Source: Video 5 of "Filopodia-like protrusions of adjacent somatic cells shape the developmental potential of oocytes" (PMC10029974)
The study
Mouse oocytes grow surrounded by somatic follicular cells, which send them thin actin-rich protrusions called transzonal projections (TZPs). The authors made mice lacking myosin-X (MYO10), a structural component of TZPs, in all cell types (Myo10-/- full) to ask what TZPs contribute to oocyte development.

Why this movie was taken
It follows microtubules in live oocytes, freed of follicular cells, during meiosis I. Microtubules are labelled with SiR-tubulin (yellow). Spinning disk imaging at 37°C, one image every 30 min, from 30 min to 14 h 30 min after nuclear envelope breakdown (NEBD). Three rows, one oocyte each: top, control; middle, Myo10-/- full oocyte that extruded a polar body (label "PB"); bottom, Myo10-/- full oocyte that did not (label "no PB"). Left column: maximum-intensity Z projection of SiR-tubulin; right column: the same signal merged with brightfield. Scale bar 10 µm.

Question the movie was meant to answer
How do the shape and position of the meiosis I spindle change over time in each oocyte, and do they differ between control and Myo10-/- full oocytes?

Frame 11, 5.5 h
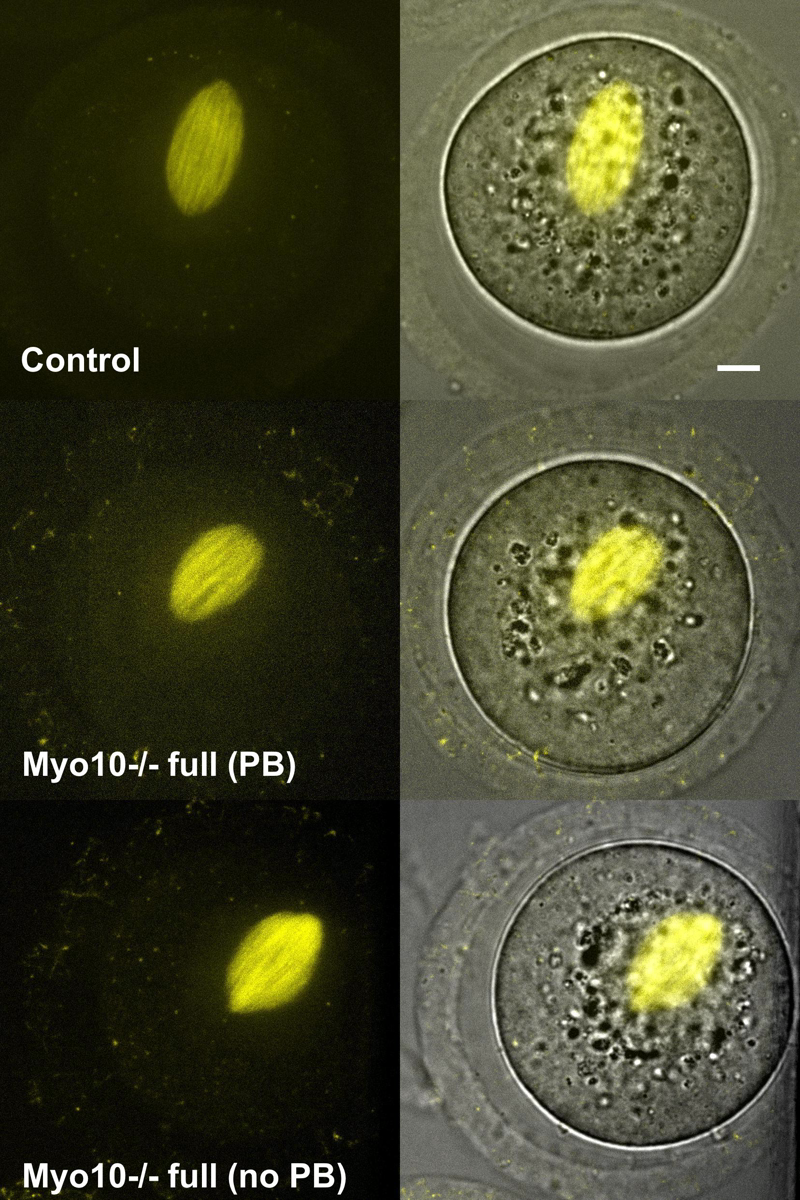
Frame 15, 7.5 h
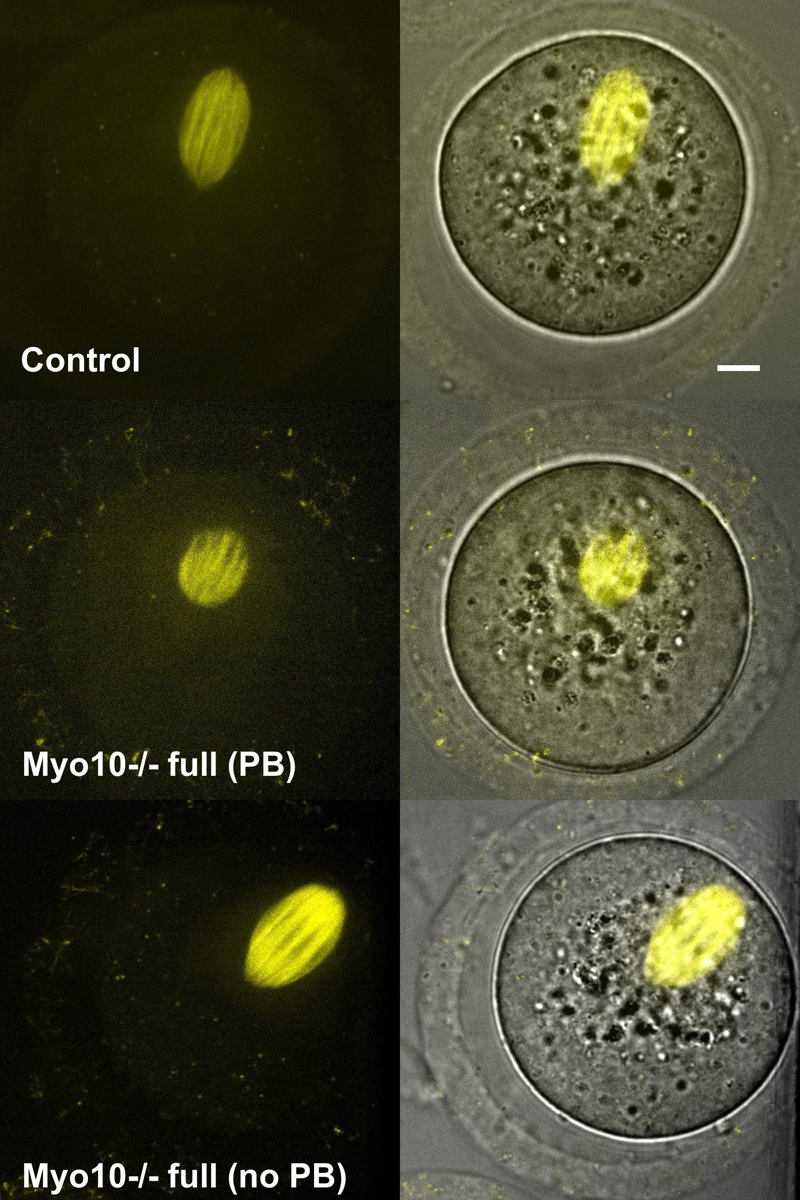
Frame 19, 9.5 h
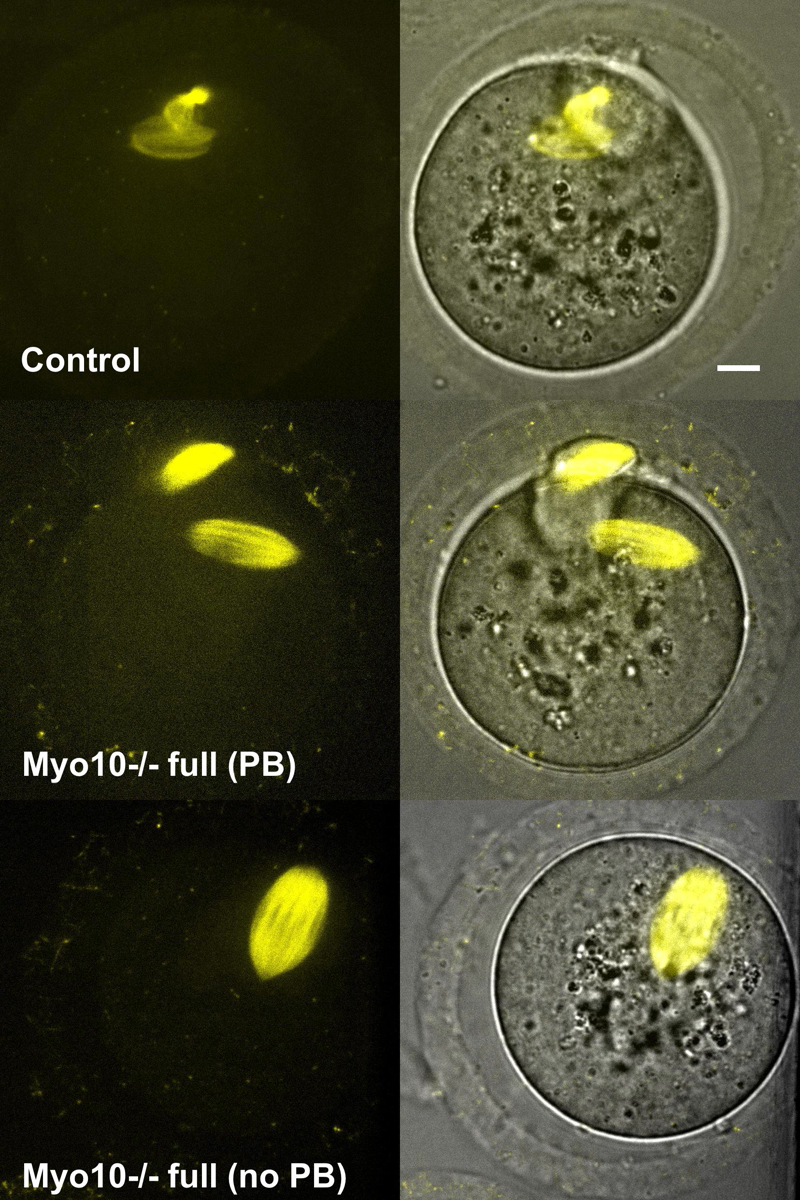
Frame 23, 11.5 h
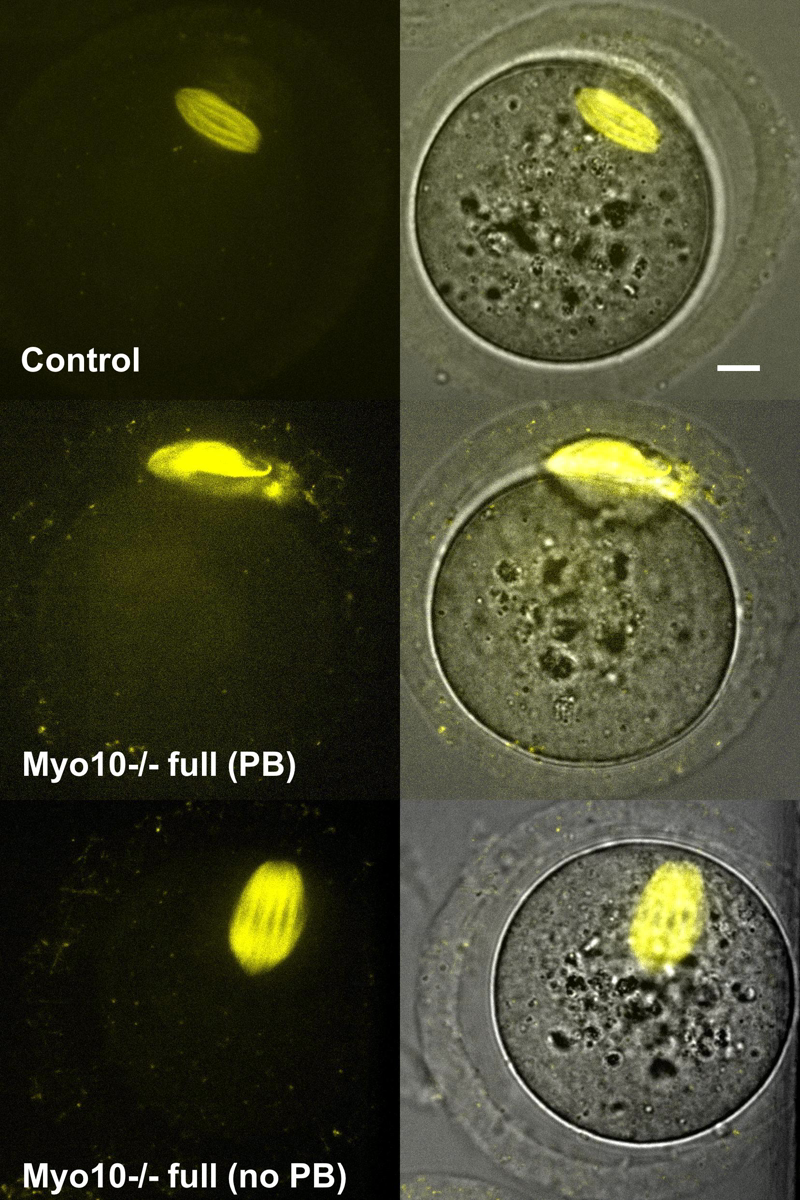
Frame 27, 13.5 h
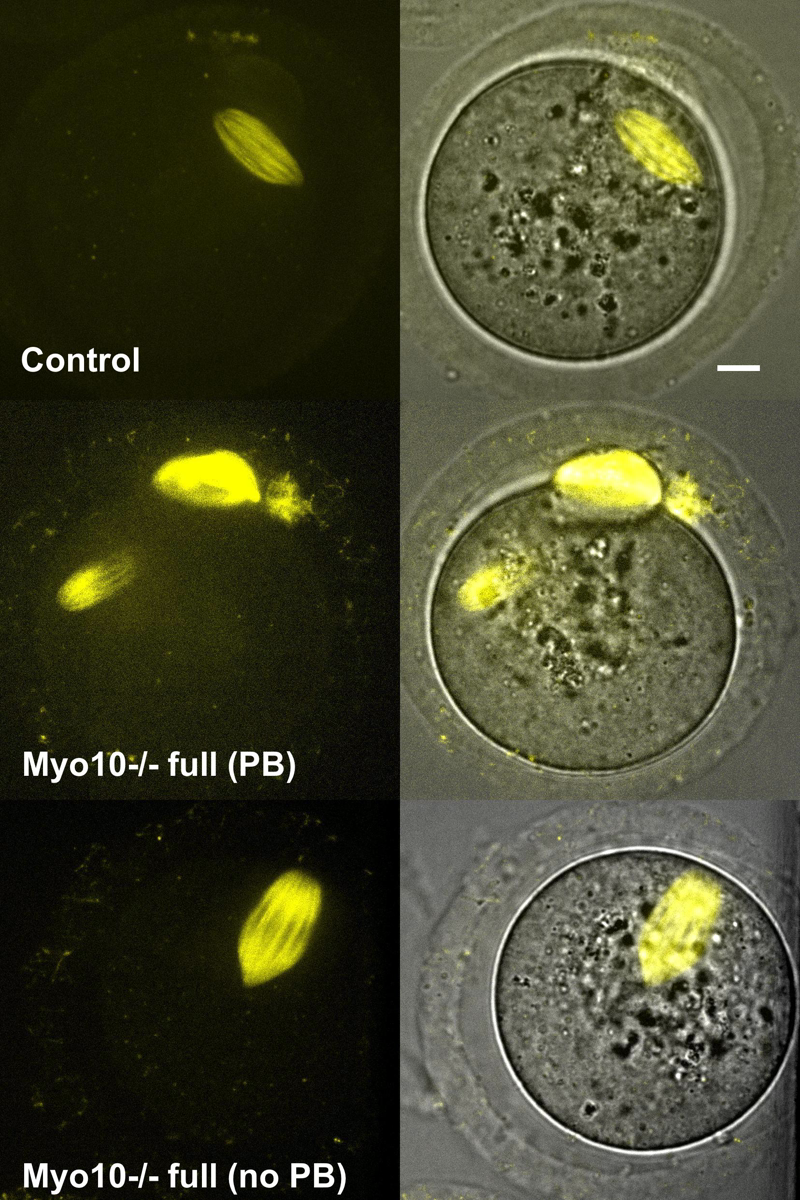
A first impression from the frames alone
Spindle shortening and broadening may be a pre-anaphase signature that the arrested oocyte shows only at the end. In the frames, both dividing oocytes show a shorter, blunter meiosis I spindle before the polar body bulge. The PB spindle shortens from about 28 to 20 µm between 5.5 and 7.5 h. The control spindle shortens from about 33 to 29 µm and looks broader and blurred at 8 h. The no-PB spindle stays long and sharply bundled until 13.5 h, then shortens from about 30 to 27 µm and loses roughly 30% of its signal by 14.5 h. Tilt was the favoured reading for each cell, but shortening in all three raises a second possibility: a real change in spindle mechanics before anaphase. If so, the no-PB oocyte could be very late rather than permanently arrested, and the movie ends too early to tell.

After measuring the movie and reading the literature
Apparent spindle shortening is not a shared pre-division sign
In one of three mouse eggs the dividing spindle looks much shorter mainly because it turns toward the camera; the smaller changes in the other two cannot be separated from tilt in flat images, and they do not show that the undivided egg is about to divide.

The finding proposes that the mouse meiosis I spindle truly shortens and broadens before anaphase, and that the arrested oocyte starts the same change in its last hour. The deciding test, spindle length in three dimensions, cannot be run on projections, so tilt stays an inference.

Projected shortening is present. The PB spindle falls from 26.0 to 18.5 µm between 5.5 and 7.5 h, the control from 31.3 to 27.2 µm by 8 h. Broadening is absent in all three oocytes.

In one of three, the PB oocyte, rotation is well supported. Its spindle becomes almost a disc by 8 h, without the widening that constant-volume shortening requires, and the polar body then appears as an out-of-focus dome over the oocyte. That frame is probably already anaphase, since protrusion followed anaphase onset in 20 of 20 oocytes elsewhere. Width and signal fell slightly too, so rotation may not be the whole cause. 

In the control, a tilt near 36 degrees would suffice, but a real shortening of up to 13% is open. The nearest paper, PMC7341875, has lengths that imply a similar modest decrease (my arithmetic), though it does not say so.

The arrested oocyte drifted throughout: 29.6 µm at 6.5 h, 26.0 at 12 h, 28.8 at 13.5 h, 26.9 at 14.5 h. The last decline ends above the 12 h value, from which it recovered undivided. Against this reading, that decline is the largest of 17 one-hour changes, by a narrow margin. Length was shorter when the spindle lay at a steeper in-plane angle (rho -0.80, n = 19), but step-to-step changes were not significantly related.

Dimming of this spindle by 27-30% after 13.5 h is seen and stands out from all earlier hours. Background and puncta stay steady, so it is not a display step. Its cause is untested. Both dividers also lost signal before dividing, more gradually; I withdraw my earlier statement that they did not. This similarity slightly favours the finding, but no anaphase follows within the movie.

Neither other movie opened labels microtubules, so repetition is not testable. In both, the no-PB oocyte is undivided at 18 h, but these are different cells and this one's later fate is unseen.

The authors measured length only at 7 h and only in spindles parallel to the imaging plane, which already guards against projection. Figures 4, 5 and S5 and the review history do not show the late change. I score the finding as mainly a projection effect, with one unexplained dimming in one cell; original Z stacks would settle it.

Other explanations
(a) Shared real pre-anaphase shortening in all three: about 7%. Modest real shortening in control: about 30%. For: control falls at all 5 steps before division; in PMC7341875 7.2 µm = 24% implies about 30 µm before anaphase against 33.6 at formation (my arithmetic), with SiR-tubulin spindles measured, for the migration analysis, only when horizontal. Against: no broadening in 0 of 3; 29% (PB, to 7.5 h), 13%, 7% are unlike magnitudes; no-PB was shorter at 12 h and recovered.
(b) no-PB oocyte late rather than arrested: about 8%. For: it dims and shortens together at the end, and both dividers also lost signal before dividing. Against: no bulge at 14.5 h; polar bodies in the paper appear by about 12 h (Fig 4C), although Methods selected videos whose controls divided before 12 h; 0 of 2 other no-PB oocytes divided by 18 h. Its own fate after 14.5 h is unseen.
(c) Global gain or lamp step: excluded. 
(d) Spindle deterioration or microtubule loss after long metaphase, (e) spindle at a poorly imaged depth, (f) dye loss: about 40, 35 and 15% for the dimming; all untested.

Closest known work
Nearest: PMC7341875 (opened): mouse meiosis I, SiR-tubulin, length at formation, 5 min before anaphase and after. Same stage and dye; no arrested oocytes, and no stated pre-anaphase shortening in the passages read. Left as new: only a one-cell late dimming without division.
PMC6168559 (opened): spindle lengthens 8.2 µm during anaphase; protrusion follows anaphase onset. Differs: says nothing on pre-anaphase shortening in passages read.
PMC11222656 (opened, keyword read): no relevant C. elegans shortening passage returned.
PMC6719438 (abstract only): Drosophila spindle proteins redistribute during long metaphase; a loose precedent.
PMC10029974: source paper.

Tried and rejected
Constant-volume shortening: rejected for PB; not decisive for control, where predicted width is 17.9 against 16.6. Global gain change: rejected. Control blur: not seen. My earlier claim that both dividers held or brightened their signal before division was wrong and is withdrawn: both declined until 7.5-8 h; control brightened only at 8.5 h, during division. First V6 segmentation of the no-PB row failed and was redone: plate 17.4 x 8.8 at 8 h, 20.2 x 8.7 at 13 h, 20.4-23.4 x 11.4-12.3 at 15.5-18 h, no separation; the same measurement detects anaphase in control (two masses at 9.5 h) and PB (8.5 h). Searches 20-23, 28-30, 33, 34 gave no direct report of mouse pre-anaphase shortening among titles and openings; this is not proof of absence.

